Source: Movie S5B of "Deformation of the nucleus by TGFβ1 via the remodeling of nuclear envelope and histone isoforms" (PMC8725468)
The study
The authors treat cultured human Huh7 hepatocellular carcinoma cells with the cytokine TGFβ1 (10 ng/mL to induce epithelial-to-mesenchymal transition) and study the nucleus, its envelope and lamina, and its chromatin by fixed-cell staining and live confocal imaging.

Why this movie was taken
It follows a soluble nuclear protein, a lamina protein and chromatin together in living TGFβ1-treated cells. GFP-NLS (green) is GFP carrying a nuclear localization sequence, used to track where nuclear-residing proteins are; mCherry-lamin A (red) marks lamin A; CFP-H2B (cyan) is a tagged histone that marks chromatin. All three are expressed from transfected plasmids. Single merged panel; the related figure images are sums of z-stacks. Recording started after 24 h of TGFβ1; the printed clock counts from the first image and runs from 0 to 3 h 10 min over 20 frames, about 10 min apart. Scale bar 10 µm. There is no untreated cell panel in this movie.

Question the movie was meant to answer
In TGFβ1-treated cells, where are GFP-NLS and lamin A relative to the chromatin over time, and do any changes in them coincide?

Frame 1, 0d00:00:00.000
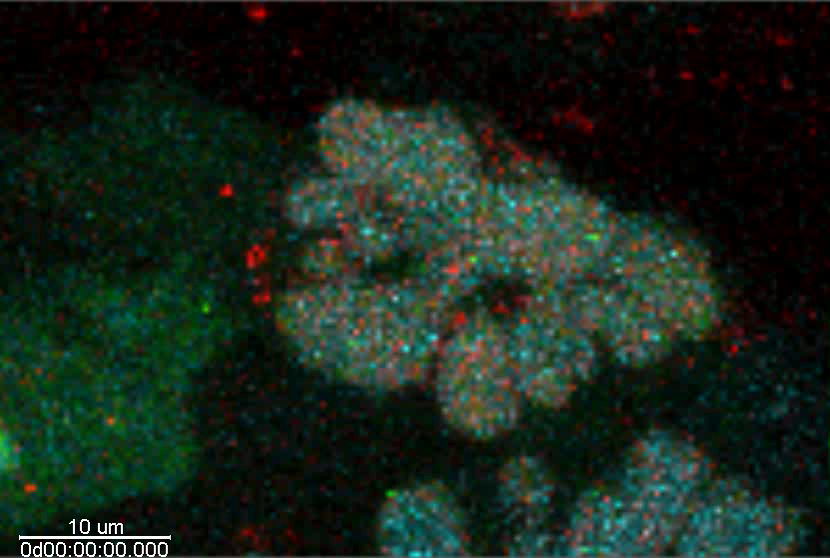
In these Huh7 liver cancer cells, 24 h into TGFβ1 treatment, the nuclear envelope separates chromatin from cytoplasm. Beneath its inner membrane, lamin A forms part of a meshwork that supports nuclear shape and tethers chromatin, with a smaller pool in the interior. Importins carry GFP-NLS in through nuclear pores. Because the protein is soluble, it should stay concentrated inside only while import outpaces leakage, so its escape would report a ruptured envelope or failing import. CFP-H2B marks the chromatin against which GFP-NLS and lamin A can be compared.

The central nucleus is large, nearly 30 µm across, and deeply lobed, with gaps between lobes that probably are folds or cytoplasmic channels. Its H2B is spread through the lobes without condensed chromosomes, which argues against mitosis. Lamin A overlaps the chromatin without a clear continuous rim, although a summed z-projection could hide one. GFP-NLS fills the lobes about four times more strongly than the cytoplasm beside them, so the nucleus is retaining it. Lobed chromatin masses below show the irregular shape is not unique to this cell.

To the left, GFP-NLS fills a bright sheet with little H2B or lamin A, probably a neighbour's cytoplasm. Leakage, weak import or overexpression could explain this. A fainter sheet above it adjoins the central nucleus and may be that cell's own cytoplasm. Without an untreated cell, none of these features can be assigned to TGFβ1.

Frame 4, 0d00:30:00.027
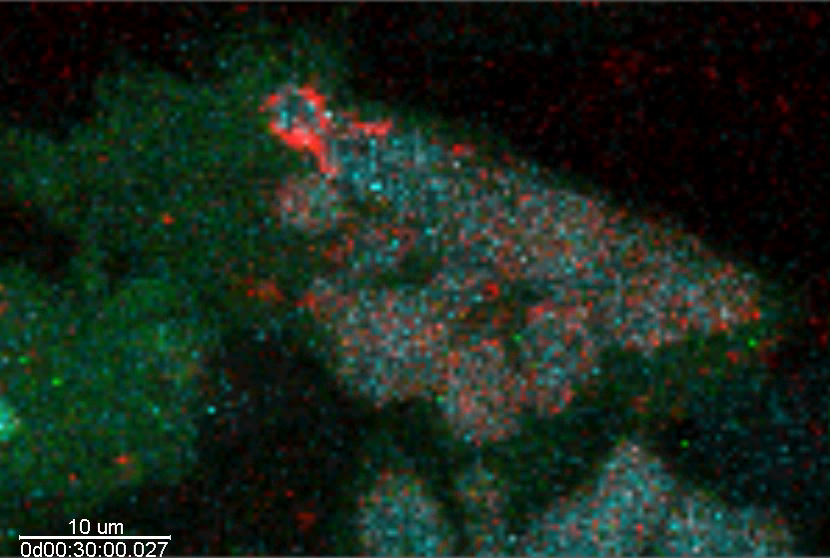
The central nucleus has probably ruptured between 20 and 30 min. Through 20 min its lobes kept GFP-NLS while the upper-left lobe rounded up and bulged outward. Ten minutes later GFP-NLS has dropped across the chromatin and risen in the surrounding cytoplasm, so the soluble pool has probably escaped through a breach. Bleaching would not raise the cytoplasmic signal, and H2B shows no condensed chromosomes to suggest mitosis.

In the same interval lamin A concentrates at the tip of that lobe, ringing a small knob of H2B, while the chromatin just behind it looks lamin-poor. The knob is probably chromatin herniating through the gap. In other cells, lamin A/C gathers at rupture sites within minutes, partly through the DNA-binding protein BAF, but BAF is not labelled here.

The upper lobes have lost their rounded outlines, as if outflow had relieved internal pressure. Lamin change and leakage coincide within one 10 min step, so their order is unresolved.

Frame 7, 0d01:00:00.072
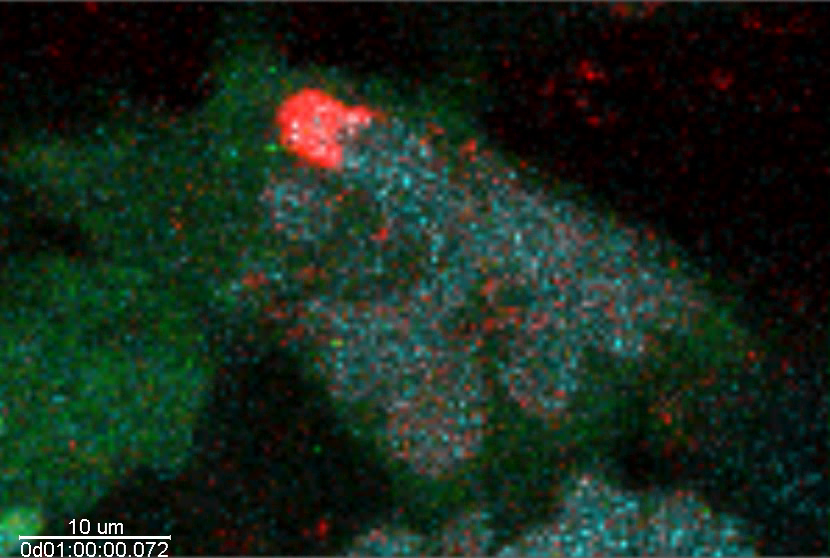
The ruptured nucleus is building what is probably a lamin scar over its herniated chromatin, but it has not recovered its soluble contents. Lamin A first fills in from the base of the knob, leaving some H2B exposed at its tip at 40 min, then covers the whole knob by 50 min. By 60 min the patch, roughly 5 µm across, has hardly grown, so most of the build-up took about 20 min. H2B still overlaps it.

Meanwhile lamin A over the rest of the nucleus falls by about a fifth relative to H2B, which persists. A nucleus below keeps its lamin A over the same time, so bleaching is an unlikely cause. Mobile lamin A has probably been drawn to the exposed chromatin, as in fibroblasts, where a nucleoplasmic pool of A-type lamins is recruited to ruptures through BAF (PMC8909658); leakage could add to the loss.

GFP-NLS is now spread almost evenly through nucleus and cytoplasm, as seen when the same recording is viewed without H2B, so the lamin patch alone has not restored retention. The breach may still be open, or it may have sealed while import lags; in other cells resealing is followed by gradual re-import. The nucleus also draws back from the right-hand cell tip and its lower lobes separate more deeply, consistent with lost volume or a softened envelope.

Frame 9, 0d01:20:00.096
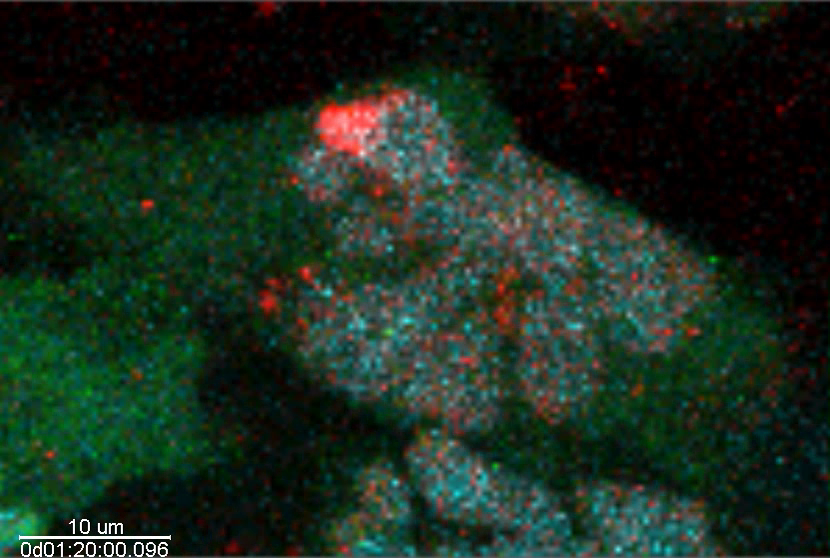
The ruptured nucleus seems to be pulling its herniation back in and regaining shape, but it still barely concentrates GFP-NLS. The lamin A scar changes little up to 70 min. By 80 min it has shortened from about 5 to 4 µm and sits flush against the upper lobe, which has rounded up again, and H2B still shows through it. The knob is probably retracting or compacting, though a turned nucleus would also make it look smaller.

Lamin A is stronger again over the rest of the chromatin and, relative to H2B, is close to its level before the rupture, so the earlier fading was reversible. Some lamin may be leaving the scar, or new protein may be arriving. Lamin A also marks clefts between lobes, probably envelope folds.

The rounder lobe hints at returning volume, perhaps with resealing, but GFP-NLS still fills the cytoplasm, which now spreads beyond the nucleus on the right, and is only slightly denser over chromatin than beside it. Shape and lamin A are therefore changing before any clear recovery of retention.

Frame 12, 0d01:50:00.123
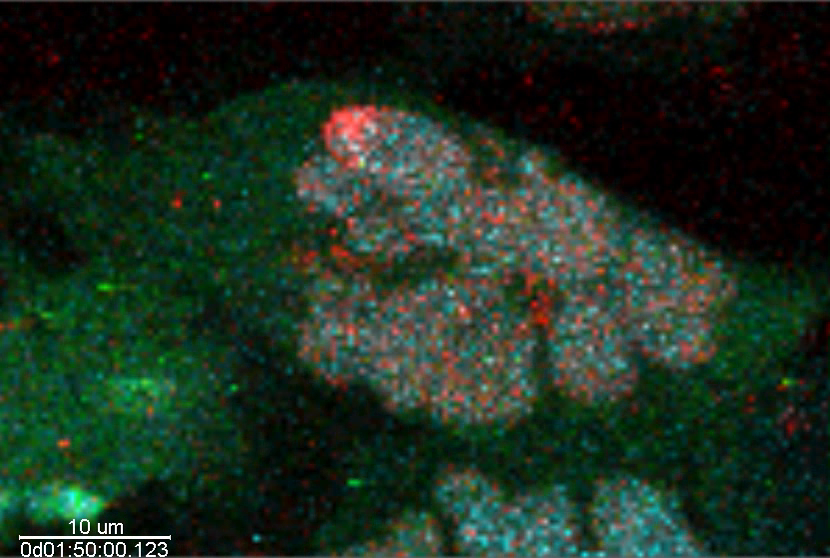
The nucleus is taking its herniation back into the lobe and regaining a fuller shape, while the lamin A scar starts to disperse. The scar is still dense at 90 min, narrows by 100 min, and by 110 min is a dimmer cap over the lobe's rounded end, with H2B now clearer beneath it. This supports retraction of the knob rather than just a turned nucleus.

Over the same 30 min lamin A strengthens across the other lobes and, relative to H2B, regains its level from before the rupture at about 90 to 100 min. Lamin leaving the scar is probably rejoining the general lamina, although new synthesis or re-import could contribute. Lamin A also persists in the clefts, so the folds outlast the early repair.

The lobes become rounder and smoother-edged, which suggests the nucleus is refilling. GFP-NLS is beginning to return as well: viewed without H2B, the lobes stand out again from the darker clefts, and GFP-NLS over chromatin reaches about 1.6 times that of the nearby cytoplasm, up from about 1.3 at 60 min. Import is therefore probably starting to outpace leakage, which suggests an envelope at least largely resealed. Much GFP-NLS remains cytoplasmic, so lamin A redistribution is ahead of retention but now overlaps its first recovery.

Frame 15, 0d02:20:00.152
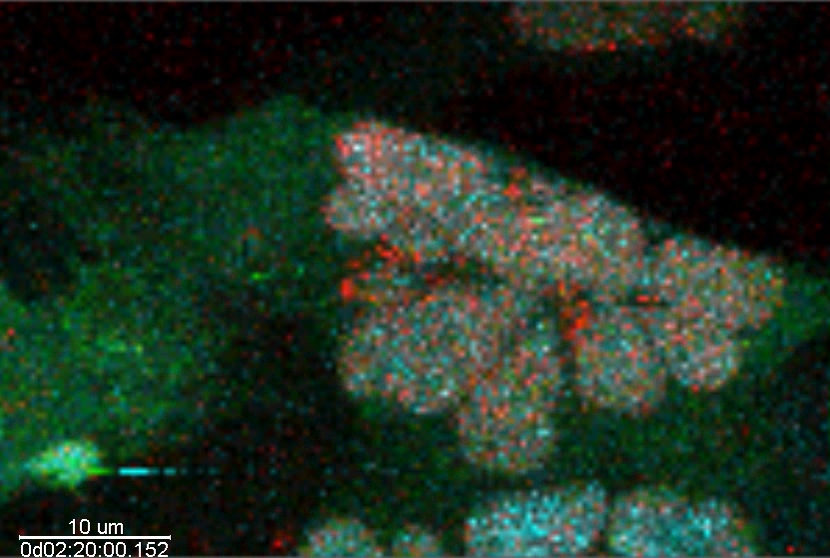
The nucleus has largely dissolved its lamin A scar and keeps re-accumulating GFP-NLS, though recovery is far from complete. The scar is still a cap at 120 min, thins to an arc around the lobe's end by 130 min, and by 140 min leaves only a few brighter spots. H2B now fills that lobe without a projecting knob, so the herniated chromatin appears to have been taken back in.

GFP-NLS over the chromatin reaches about 1.75 times the nearby cytoplasm by 140 min, as expected if a resealed envelope lets import outpace leakage. That is still less than half the roughly fourfold excess before the rupture, and cytoplasmic GFP-NLS remains. Scar dispersal and returning retention therefore overlap.

The nucleus is also becoming more lobed: a lower lobe pushes out by 130 min and persists. It carries both H2B and lamin A, without a lamin cap or fresh GFP-NLS loss, so it looks like bulging of an intact envelope, probably from refilling or cytoskeletal force. Lamin A remains concentrated in the clefts, so these folds outlast the scar.

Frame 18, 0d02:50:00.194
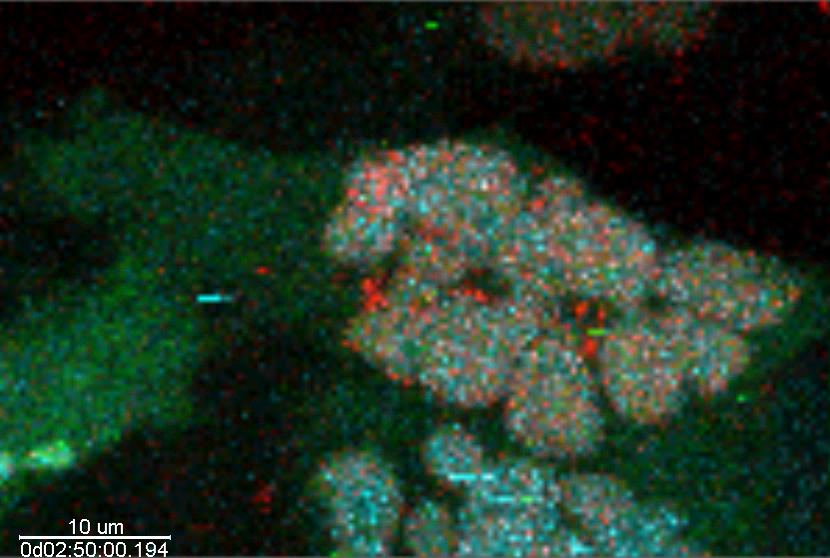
The nucleus is holding its repaired state, with no new rupture visible, while its lobes keep remodelling. The upper edge, fairly straight at 140 min, becomes scalloped as neighbouring lobes round up and a notch deepens between them. The long cleft between upper and lower lobes narrows to small gaps, and lamin A stays visible along them where H2B and GFP-NLS are sparse. These are probably envelope folds being pressed together as the nucleus refills or as the cytoskeleton reshapes it, although mCherry-positive specks also lie outside nuclei, so some foci could be cytoplasmic particles.

A weak lamin A patch remains on the flank of the once-herniated lobe, so dispersal of the scar has slowed and is incomplete. The lobe's H2B stays inside a smooth outline.

GFP-NLS over the chromatin rises to about twice the nearby cytoplasm, while cytoplasm to the left of the nucleus dims slightly. Bleaching would not raise the nuclear signal, so continuing import is the better explanation.

Below, an H2B-rich nucleus moves closer and shows a small round lobe that appears detached by 170 min. This could be a bleb or micronucleus, or a lobe joined out of view.

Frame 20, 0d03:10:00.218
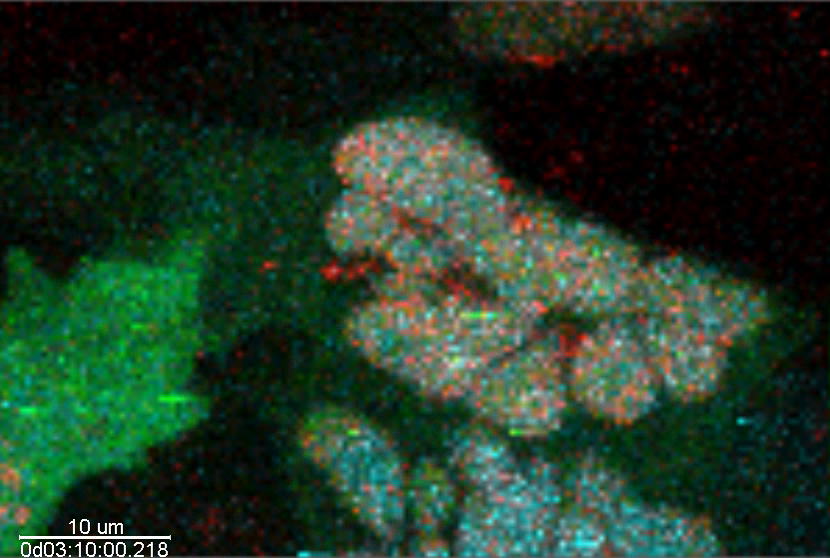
The nucleus ends the movie repaired but still misshapen. The last discrete lamin A patch on the once-herniated lobe is gone by 190 min, so the scar has proved transient, although that lobe as a whole stays richer in lamin A than the rest of the nucleus. It now pushes outward with a smooth H2B edge and no knob, while the lower lobes draw closer together. Cytoskeletal forces are probably still shaping a soft, folded envelope, and lamin A persists in the clefts.

GFP-NLS over the chromatin is now a little more than twice that of the adjacent cytoplasm, which holds steady, consistent with sustained import. Before the rupture the excess was nearly fourfold, so recovery is partial.

The left-hand neighbour changes most: its GFP-NLS brightens by about half in 20 min and its edge becomes sharp and spiky as lamin A-positive material appears near its far side. A new leak from its nucleus is possible, but so is retraction that thickens the cell, or movement into view.

In the nucleus below, the seemingly detached body now abuts the main chromatin, favouring a lobe over a micronucleus. Its left lobe, now more fully in view, has an H2B-poor tip that contains lamin A and GFP-NLS. The tip is plainest in this last frame but was already H2B-poor at 170 min, so it is probably an existing bleb rather than a new one.

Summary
The nuclear envelope keeps imported GFP-NLS beside chromatin, while lamin A supports it from within. At the start, the central lobed nucleus holds GFP-NLS at about four times the level of its dim cytoplasm. Between 20 and 30 min, after one lobe bulges, the nucleus probably ruptures: GFP-NLS drops over chromatin and rises in the cytoplasm until the two are nearly even, and lamin A gathers around a small H2B knob, probably herniated chromatin. Lamin A covers the knob by 50 min and falls by about a fifth elsewhere, while H2B persists. From 80 to 110 min the knob appears to be drawn back, the lobes round up and lamin A returns across the nucleus. The scar thins to a few spots by 140 min and its last discrete patch is gone by 190 min. GFP-NLS begins returning around 90–110 min and ends at about twice the cytoplasmic level, consistent with resealing and import. The nucleus ends repaired but folded, without condensed chromosomes that would suggest mitosis.

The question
The movie answers largely. GFP-NLS is concentrated over chromatin at 0–20 min, spread almost evenly through nucleus and cytoplasm from 30 to about 80 min, and increasingly concentrated over chromatin again from about 90 to 190 min, without regaining its starting level. Lamin A begins spread over chromatin, concentrates on the H2B knob from 30 min, covers it by 50–60 min, then redistributes by 140–190 min. Loss of GFP-NLS and lamin A accumulation clearly coincide between 20 and 30 min, though 10 min sampling hides their order. Recovery overlaps but at different speeds: lamin A over the rest of the nucleus regains its earlier level relative to H2B by about 90–100 min, when GFP-NLS has barely begun to return. The companion movie of the same cell without H2B (S5A) makes the GFP-NLS change easier to read. One rupture, without an untreated cell carrying these markers, cannot show that TGFβ1 caused it, although untreated Huh7 nuclei in another companion movie (S1) are mostly smooth ovals.

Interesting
1. The lobe that rounds up before 30 min is the one that ruptures. Local pressure or a weak lamina could select the site. I am moderately confident of the sequence, but not of the cause. Fast imaging with labelled actin and lamin B1, with and without myosin inhibition, would test it.

2. Lamin A fades elsewhere as the scar builds and recovers as it disperses, while a nearby nucleus does not fade as the scar builds, so bleaching is unlikely. A mobile pool may move to exposed chromatin and back, but leakage and re-import of lamin A could do the same. In fibroblasts, recruitment of a mobile pool depends on BAF (PMC8909658). I am fairly confident of the pattern, less of its source. Photoconvertible lamin A, with BAF depletion, would trace the pool and test recruitment.

3. Lamin A persists in the clefts, where H2B and GFP-NLS are sparse, after the scar has gone. The clefts may be stable envelope folds that store membrane or weaken the nucleus; overlapping layers in projection, or cytoplasmic mCherry particles like those outside the nuclei, could also contribute. My confidence is low to moderate. Electron microscopy, or z-resolved imaging of emerin and lamin B1, would distinguish these.

